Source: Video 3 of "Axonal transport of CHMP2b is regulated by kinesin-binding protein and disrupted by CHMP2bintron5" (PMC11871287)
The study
CHMP2b is an ESCRT-III protein that helps form multivesicular bodies for protein degradation. The authors use live imaging in cultured rat hippocampal neurons to follow normal CHMP2b and the frontotemporal dementia mutant CHMP2b-intron5, which lacks the C-terminal end, along axons, with and without raised neuronal activity.

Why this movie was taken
It is the control-condition recording of the mutant (2 h in DMSO, the vehicle), to be compared with normal CHMP2b and with mutant-expressing neurons treated with bicuculline/4-aminopyridine to raise firing. Neurons at 14 days in vitro express EGFP-tagged CHMP2b-intron5, the only marker, shown in greyscale (brighter means more tagged protein). Single panel, spinning-disk confocal, 60x; axons were imaged about 100–300 µm from the cell body. One frame every 4 s for 4 min; the printed clock (min:s) runs 00:00 to 04:00. No scale bar is visible in the frames shown, and they do not mark which end is toward the cell body.

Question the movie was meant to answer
How are EGFP-CHMP2b-intron5 puncta distributed along the axon, and do they move, and if so how far and in what manner?

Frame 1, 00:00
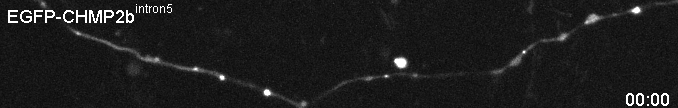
This is a stretch of a mature hippocampal axon, a thin microtubule-filled process that must move proteins and organelles between the cell body and its many presynaptic boutons. CHMP2b normally cycles between the cytosol and endosome membranes, where ESCRT-III filaments bud cargo inward to make multivesicular bodies. From other work, the ATPase VPS4 then disassembles the filaments by gripping the C-terminal tails of subunits such as CHMP2b. Intron5 lacks that tail, so the mutant probably lingers on membranes. Endosomes carrying it could still be hauled by kinesin or dynein, or could sit anchored; the movie tests which, under baseline activity.

At the start, the mutant occupies at least two pools. A dim, continuous signal along the axon suggests soluble or finely dispersed protein, while a handful of compact, unevenly spaced puncta mark local concentrations, probably on endosomes or as aggregates. Broader swellings hold moderate signal, as in the close-up, where one lies near an intense punctum with a much fainter spot between them; these are probably varicosities, whose larger volume alone would brighten a soluble protein. The brightest body lies beside the axon, so it cannot be assigned to it. One frame cannot reveal motion, and the axon's polarity is unmarked, so any later movement cannot be called anterograde or retrograde.

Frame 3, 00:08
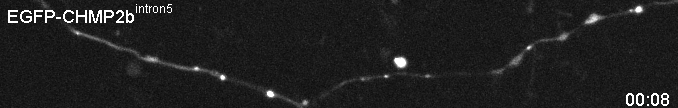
The mutant-bearing structures are not all locked in place: over 8 s several shift along the axon while their neighbours hold still. A small punctum just beyond the off-axon body travels about three of its own widths to the right, more in the first 4 s than the second. A fainter spot farther to the left of that body slips left, then stops, and the leftmost bright spot slides left into the left-hand swelling. The small punctum above the right-hand swelling moves rightward by more than its width; the large one in the close-up creeps the same way by a fraction of its width, as does the brightest left-segment punctum by about half. The off-axon body and other puncta stay put, so stage drift cannot explain these shifts.

The largest apparent move is in the close-up: the faint spot lies midway at 00:00, beside the swelling at 00:04 and beside the large punctum at 00:08. This is either a fast reversal or two different spots.

Movement in both directions within one axon suggests brief, independent pulls by kinesin or dynein on endosomal carriers, though diffusion within a loose tether could produce the smallest shifts. Losing the C-terminal tail therefore does not prevent every carrier from moving. Two intervals cannot tell sustained transport from jitter.

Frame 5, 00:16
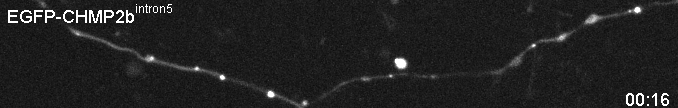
Motion of the mutant-bearing carriers remains patchy, starting and stopping within seconds. The small punctum above the right-hand swelling holds still for 4 s, then steps rightward by about its own width or more; the one just left of the off-axon body, until now stationary, also pauses before making its first step, about a width to the right. The carrier beyond that body advances a little, then stalls as its signal becomes fainter and more diffuse, perhaps by leaving focus. Farther left, the faint spot that had slipped left lies close to its neighbour at 00:12 but is gone from there by 00:16, when signal lies back near its starting place: either a brief out-and-back excursion or two different carriers.

The compact puncta of the left segment barely move, suggesting anchoring or absent motor engagement. Pauses and a reversal favour intermittent motor pulls or loosely tethered motion over sustained transport. In the left-hand swelling, signal sharpens into a compact spot, possibly an endosome shifting within it or into focus rather than new assembly.

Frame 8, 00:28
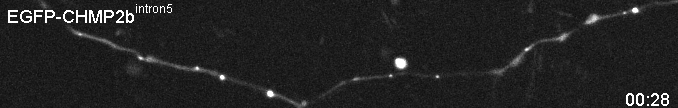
The mutant-bearing carriers continue to make short, independent runs in either direction. The small punctum above the right-hand swelling now reverses, stepping back leftward in two moves, then stalls by 00:24 near the swelling's edge. At 00:20 a second, fainter spot lies to its right and is gone 4 s later: either another carrier passing or a fragment of this one, which 4 s sampling cannot resolve.

In the left-hand swelling, the compact spot creeps left, then moves out to the swelling's left edge by 00:28, leaving diffuse signal behind. That supports a discrete endosome moving through a varicosity and argues against assembly in place. The carrier beyond the off-axon body, blurred at 00:24, is compact again at 00:28, so the mutant had probably not dispersed; focus or motion during exposure could explain the blur.

The large puncta of the left segment stay put. Reversals suggest opposing motors or loose tethering, with little net transport so far.

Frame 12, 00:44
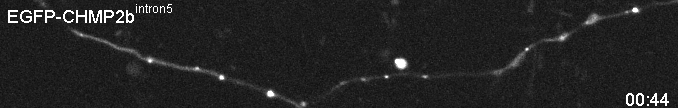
The mutant-bearing carriers keep making reversible excursions, so motion is frequent but little distance accumulates. The compact spot that had reached the left-hand swelling's edge is back inside by 00:32 and then stays within about a width, suggesting that the varicosity retains or recaptures this endosome rather than releasing it.

Beyond the off-axon body, the carrier dims at 00:32. Only faint signal is visible at 00:36 and 00:40, about three widths farther right, then a compact spot appears well to the left at 00:44. If this is the same carrier, it ran out, reversed and made a comparatively fast run back; a different carrier arriving is also possible. Its neighbour left of the body steps about a width leftward and stalls.

In the close-up, the large punctum and its faint companion drift right, then back, while the nearby swelling barely shifts. They may share a tether or a flexing stretch of axon. The large left-segment puncta remain stationary, consistent with anchoring.

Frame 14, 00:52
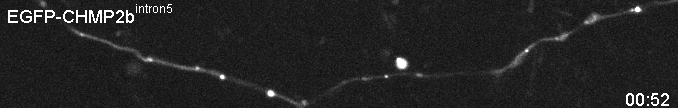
The mutant-bearing carriers continue to move independently over short distances. In the close-up, the faint companion steps toward the large punctum in both intervals, covering over a width in total, while the large punctum creeps less than half its own width in the same direction. Their gap narrows and the nearby swelling does not follow. This weakens the earlier idea of a shared tether or flexing axon as the whole explanation: the companion is probably a separate endosome under its own motor pull or loosely tethered drift. They remain distinct, so there is no fusion to report.

Beyond the off-axon body, the carrier holds position but blurs by 00:48, then shifts slightly left, away from its sharp appearance at 00:44. Its left neighbour and the small punctum above the long swelling stay put. In the varicosity between that swelling and the close-up, a compact spot is gone by 00:48, when a faint spot lies just outside on the long-swelling side, then slightly closer in at 00:52; an endosome probably slipped out and partly back. The bright left-segment puncta remain anchored, while the spot in the left-hand swelling softens at 00:52 without moving.

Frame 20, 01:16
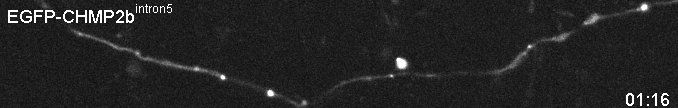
The mutant-bearing carriers still shuttle rather than travel, and two now show repeated out-and-back movement. The carrier beyond the off-axon body jumps several widths right by 00:56, is back near its start by 01:00, pauses for about 8 s, jumps right again at 01:12, then slips partway back as it dims. Its left neighbour alternates between two stops roughly a width apart. Returning to similar places suggests preferred docking sites or an elastic tether, with opposing motor pulls another possibility; identity swaps between samples cannot be excluded.

The left-hand swelling's endosome, now the leftmost carrier, leaves: it steps left to the edge, partly returns, then steps left again out of the swelling and dims by 01:12, so the varicosity did not hold it. The three bright puncta next along the axon stay fixed. The small punctum above the long swelling shifts about a width or more right between 00:52 and 01:00, then stops. The bright punctum at the far right creeps rightward by slightly more than its own width over 24 s, without reversing, while the adjacent swelling barely shifts. This slow progression is probably strongly resisted transport or drift on a loosening tether.

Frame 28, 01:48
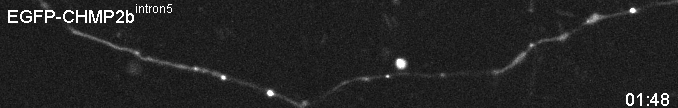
The bright mutant-bearing punctum at the far right now reverses. It pauses until 01:24, then moves back toward the neighbouring swelling by about two of its own widths, fastest between 01:28 and 01:32 and slowing toward 01:48. The swelling hardly moves, so axon flexing or drift is an unlikely cause. The reversal weakens my earlier reading of a steadily loosening tether. A heavily loaded endosome pulled by alternating motors, or recoiling on an elastic tether, fits better, and it remains one compact body throughout.

A faint carrier on the thin axon between the second varicosity and the long swelling creeps steadily toward the long swelling, by nearly three of its own widths by 01:44, a small directed run. The carrier left of the off-axon body again switches between its two stops, strengthening the case for local confinement. Beyond that body, faint signal lies farther right at 01:20, nearer the body from 01:28 to 01:44, and farther right again at 01:48, probably one shuttling carrier, though its faintness leaves identity uncertain. The two brightest left-segment puncta stay fixed, so anchored, shuttling and slowly directed populations coexist.

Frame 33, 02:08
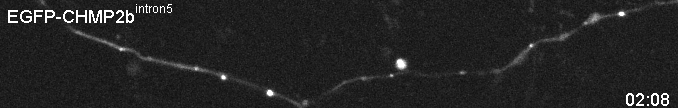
The large mutant-bearing punctum at the far right resumes its run toward the neighbouring swelling: it stays put until 01:56, then steps the same way in each of the next three intervals, covering roughly two of its own widths by 02:08. A passive elastic recoil should die away rather than restart, so this weakens that option from my last note and favours renewed motor pulling, perhaps by dynein or kinesin re-engaging; axon polarity remains unknown. The swelling again barely follows.

Beyond the off-axon body, the carrier slips left at 01:52, then apparently runs several widths right, slowing to a stop by 02:04–02:08. Its faintness at 01:56 leaves identity slightly uncertain. Its left neighbour steps right once and stays, as if switching docking sites. The leftmost carrier oscillates, then jumps left at 02:08.

The two brightest left-segment puncta remain fixed. Because the large far-right punctum moves, heavy mutant load alone probably does not explain their anchoring.

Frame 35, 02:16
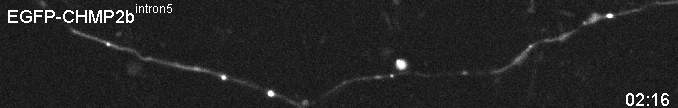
Two mutant-bearing carriers are now moving persistently in one direction. The large far-right punctum steps toward the neighbouring swelling twice more, by just over its own width and then less, making five consecutive moves the same way since 01:56 and nearly four widths in all. The swelling barely shifts, so a processive motor team is the likeliest cause, with the slowing perhaps reflecting resistance near the varicosity. The leftmost carrier extends its 02:08 jump with two further leftward steps, also slowing, and stays compact.

Others differ: beyond the off-axon body, the faint carrier apparently runs several widths right by 02:12 and is nearly back by 02:16, keeping to its shuttling habit. The faint carrier in the stretch left of the off-axon body blurs, then reappears several widths to the right, probably the same endosome moving toward its near-stationary neighbour beside the body. The two brightest left-segment puncta remain anchored.

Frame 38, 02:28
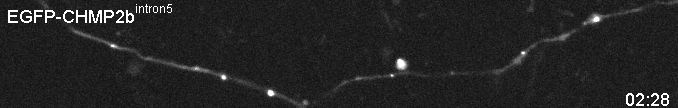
The large mutant-bearing punctum completes its run and enters the neighbouring varicosity. It moves about its own width by 02:20, then roughly half a width or slightly more per interval, while the swelling stays in place. Eight consecutive moves the same way since 01:56 strengthen the case for processive motor transport. It has not yet stopped, so whether the varicosity will capture it is unknown.

A smaller carrier also slows at a swelling: the one above the long swelling slides about two widths into it, blurring on the way, then is compact and still from 02:24. Varicosities may favour docking or motor detachment; without a synaptic marker, calling them boutons is a guess. The faint carrier left of the off-axon body reverses, runs several widths back left and nearly stalls on a stretch with no obvious swelling, so stalling is not confined to varicosities.

The leftmost carrier slips left, pauses, then jumps back about two widths, so my reading of it as persistently directed was premature. Beyond the off-axon body, the faint carrier apparently shuttles right and back, then farther left. The two brightest left-segment puncta remain fixed.

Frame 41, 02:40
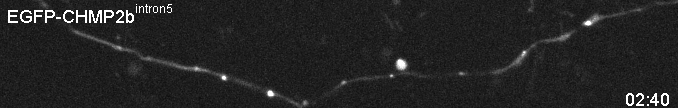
The large mutant-bearing punctum pauses inside the varicosity but is not held there. It barely moves by 02:32, takes a short step by 02:36, then advances about its own width to reach the far edge by 02:40. The diffuse signal of the varicosity stays behind, showing that the compact body moves through a stationary swelling. The pause and restart suggest resistance or brief motor detachment, then re-engagement; capture at the edge remains possible. A faint spot there is no longer resolved beside it, but overlap at this resolution cannot establish fusion.

The faint carrier left of the off-axon body likewise resumes its leftward run, slowing to a stop by 02:36, so its earlier stall was temporary. The punctum at the long swelling stays docked. The brighter carrier just left of the off-axon body makes another out-and-back step, and the faint one beyond it shuttles right, left and right. The leftmost carrier shifts right, then stalls. The two brightest left-segment puncta remain anchored.

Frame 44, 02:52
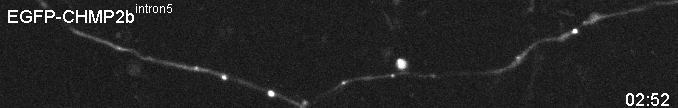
The large mutant-bearing punctum leaves the varicosity and carries on in the same direction, so capture at its edge did not happen. It advances about its own width, then slightly more, then only about half, crossing the thin stretch of axon and reaching the near end of the next swelling by 02:52. A faint spot remains at the edge of the varicosity it left. This is probably the spot I could no longer resolve at 02:40, so the large body apparently passed it without fusing. Renewed slowing near a swelling again suggests local resistance or weaker motor engagement.

Beyond the off-axon body, the carrier makes three consecutive leftward steps of similar size, dimming but traceable: a longer directed run within its shuttling range. The punctum in the long swelling creeps farther in and blurs, so "docked" was too strong. The leftmost carrier makes another out-and-back step. The two brightest left-segment puncta remain anchored.

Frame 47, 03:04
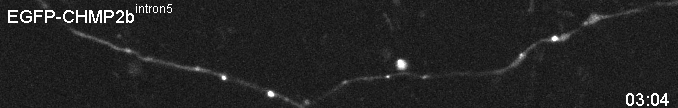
The large mutant-bearing punctum crosses the second varicosity without pausing. It moves just over its own width in each interval and by 03:04 is out on the thin axon beyond, with the diffuse swelling left in place. Passing through at full speed argues against my suggestion that swellings regularly slow carriers; the earlier stall was probably a local obstacle or brief motor detachment. Its stretched shape along the axon at 02:56 probably reflects motion during exposure or pulling on a deformable endosome. The faint spot it left behind persists as a discrete body, supporting passage without fusion.

A faint carrier leaves the axon's bend at 02:56 and runs toward the nearest anchored punctum, the brightest one, in two further steps of about a width or more. It is dimmer but still separate at 03:04, while the spot at the bend stays behind, so this is a short directed run rather than the bend punctum moving. Beyond the off-axon body, the carrier shuttles right, then back left. The leftmost carrier slips left, then returns and runs farther right. The two brightest left-segment puncta remain anchored.

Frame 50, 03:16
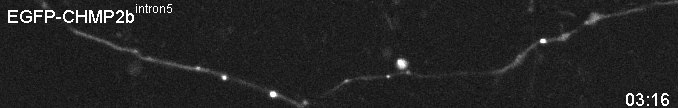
The large mutant-bearing punctum nearly stalls on the thin axon just past the second varicosity, then resumes the same run. It moves only about a third of its width by 03:08, then roughly three-quarters of a width or slightly more in each of the next two intervals. A pause outside a swelling further weakens the idea that swellings themselves slow carriers; brief motor detachment or a local obstacle fits better.

The faint carrier from the bend keeps closing on the brightest anchored punctum in shortening steps at 03:08 and 03:12, and is unresolved by 03:16. It has covered several of its own widths in one direction. The anchored punctum shifts slightly toward it, which could be a pull, contact or overlapping signal; docking is likely but fusion is not shown.

Beyond the off-axon body, the carrier runs several widths left, blurring midway. Its left neighbour makes another out-and-back step. The punctum in the long swelling dims into diffuse signal, through defocus or dispersal. The leftmost carrier gains ground rightward.

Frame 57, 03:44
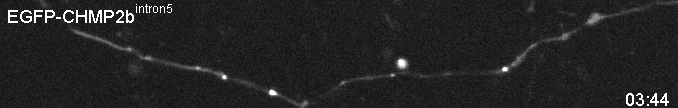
The large mutant-bearing punctum runs through the long swelling without stopping there, in the same direction as before. It moves about two of its widths by 03:20, its fastest interval, nearly two more by 03:24 and roughly one by 03:28, slows to about half by 03:32, then makes about one width in each of the next two intervals before almost stalling at the swelling's far end by 03:44. The roughly eight-width run leaves the swelling's diffuse signal in place, so processive motors remain the likeliest driver; the changing speed suggests varying resistance or motor engagement. A faint spot in the swelling, perhaps the small punctum that had dimmed, lies ahead of the large one at 03:24; faint signal lies behind it by 03:40, so they apparently passed or overlapped without evident fusion.

The carrier beyond the off-axon body heads the opposite way: it jumps right by 03:20, pauses, then creeps right as it fades, with only a faint spot farther along at 03:44. If this is one carrier, it has made a longer directed run, so "shuttling" no longer describes it fully. Its left neighbour still alternates between stops, and the leftmost carrier slips back. The two brightest left-segment puncta remain anchored.

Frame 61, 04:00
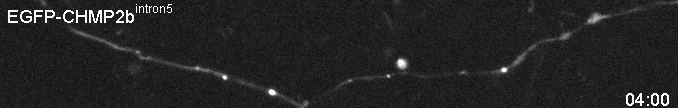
The large mutant-bearing punctum ends its run: it stays at the far end of the long swelling for the whole 16 s, its longest halt since setting off at 01:56. It remains compact, so its motors have probably detached or met an obstacle or tether; the movie ends too soon to distinguish a pause from lasting capture.

Smaller carriers keep moving. The leftmost slips left, then makes three successive rightward steps. The faint carrier beyond the off-axon body apparently goes left, returns, then jumps several widths right by 04:00, toward the halted punctum. Its left neighbour steps to its other stop and stays, while the faint carrier farther left shifts about two widths right, slips slightly back and returns.

The two brightest left-segment puncta stayed essentially anchored throughout, drifting by no more than about a width. In this axon, losing CHMP2b's C-terminal tail thus leaves a mixture: anchored puncta, frequent short reversals, a few short directed runs and one long one. Whether that differs from normal CHMP2b, or changes with firing, needs many axons from the companion conditions.

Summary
CHMP2b normally joins ESCRT-III filaments that build multivesicular bodies; from other work, VPS4 removes it by gripping its C-terminal tail. Intron5 lacks that tail; in dendrites of cultured neurons its puncta failed to recruit VPS4, showed no photobleaching recovery and hardly moved [PMC6262218]. In this axon the mutant forms a dim continuous pool and a few compact puncta, probably endosomes or aggregates, and some do travel. From 00:00 to about 01:50, smaller carriers stepped, paused and reversed independently, while the two brightest left-segment puncta stayed essentially anchored. The large far-right punctum crept away from its neighbouring swelling, then reversed after 01:24. From 01:56 it made a long one-way run, pausing inside the first varicosity around 02:32, leaving it by 02:44, crossing the second by 03:04 and reaching the far end of the long swelling by 03:44, where it stayed until 04:00. Motor-driven transport is the likeliest cause, since the axon and its swellings hardly shifted. A few faint carriers also made short directed runs (01:28–01:44, 02:56–03:12). Shuttling elsewhere probably reflects opposing motors, tethers or transient docking.

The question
Mostly answered for this one axon. Puncta are sparse and unevenly spaced along the axon, some beside or within swellings, over a dim continuous signal (00:00). Their movement is mixed. The two brightest left-segment puncta drift by less than about a width (compare 00:00 and 04:00). Smaller carriers make short, reversible moves, occasionally longer runs. One large punctum travels more than twenty of its own widths in one direction with pauses (02:08, 02:52, 04:00). Distances in micrometres and anterograde or retrograde direction cannot be given, because scale and polarity are unmarked. This movie alone cannot say whether the mutant differs from normal CHMP2b or responds to firing; the single companion axons viewed, normal protein at rest and mutant with raised firing, also mix stationary and moving puncta.

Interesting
1. Two puncta stay anchored while another, also bright enough to saturate the display, runs far. Heavy mutant load alone probably does not immobilise a carrier; the anchored ones may be tethered, lack motors or be aggregates. The contrast in movement is clear, its cause and the exact loads unknown. Test with Rab7 or LAMP1 co-labelling, synaptic markers and photobleaching recovery.

2. The large punctum passes through two varicosities, and apparently past a faint spot that persists behind it (02:52–03:04), without evident fusion. Varicosities therefore need not capture it, and the spot may be a different compartment. Passage through the varicosities is certain; lack of content exchange is not. Test with two-colour endosome labels, faster imaging and a dynein inhibitor.

3. The carrier left of the off-axon body switches between two stops about a width apart for the whole movie, sometimes within 4 s, sometimes holding one for over half a minute (01:56–02:32). This could be paired docking sites, an elastic tether or opposing motors. The pattern is fairly secure, though 4 s sampling could hide identity swaps. Test with faster tracking and actin or microtubule perturbation.

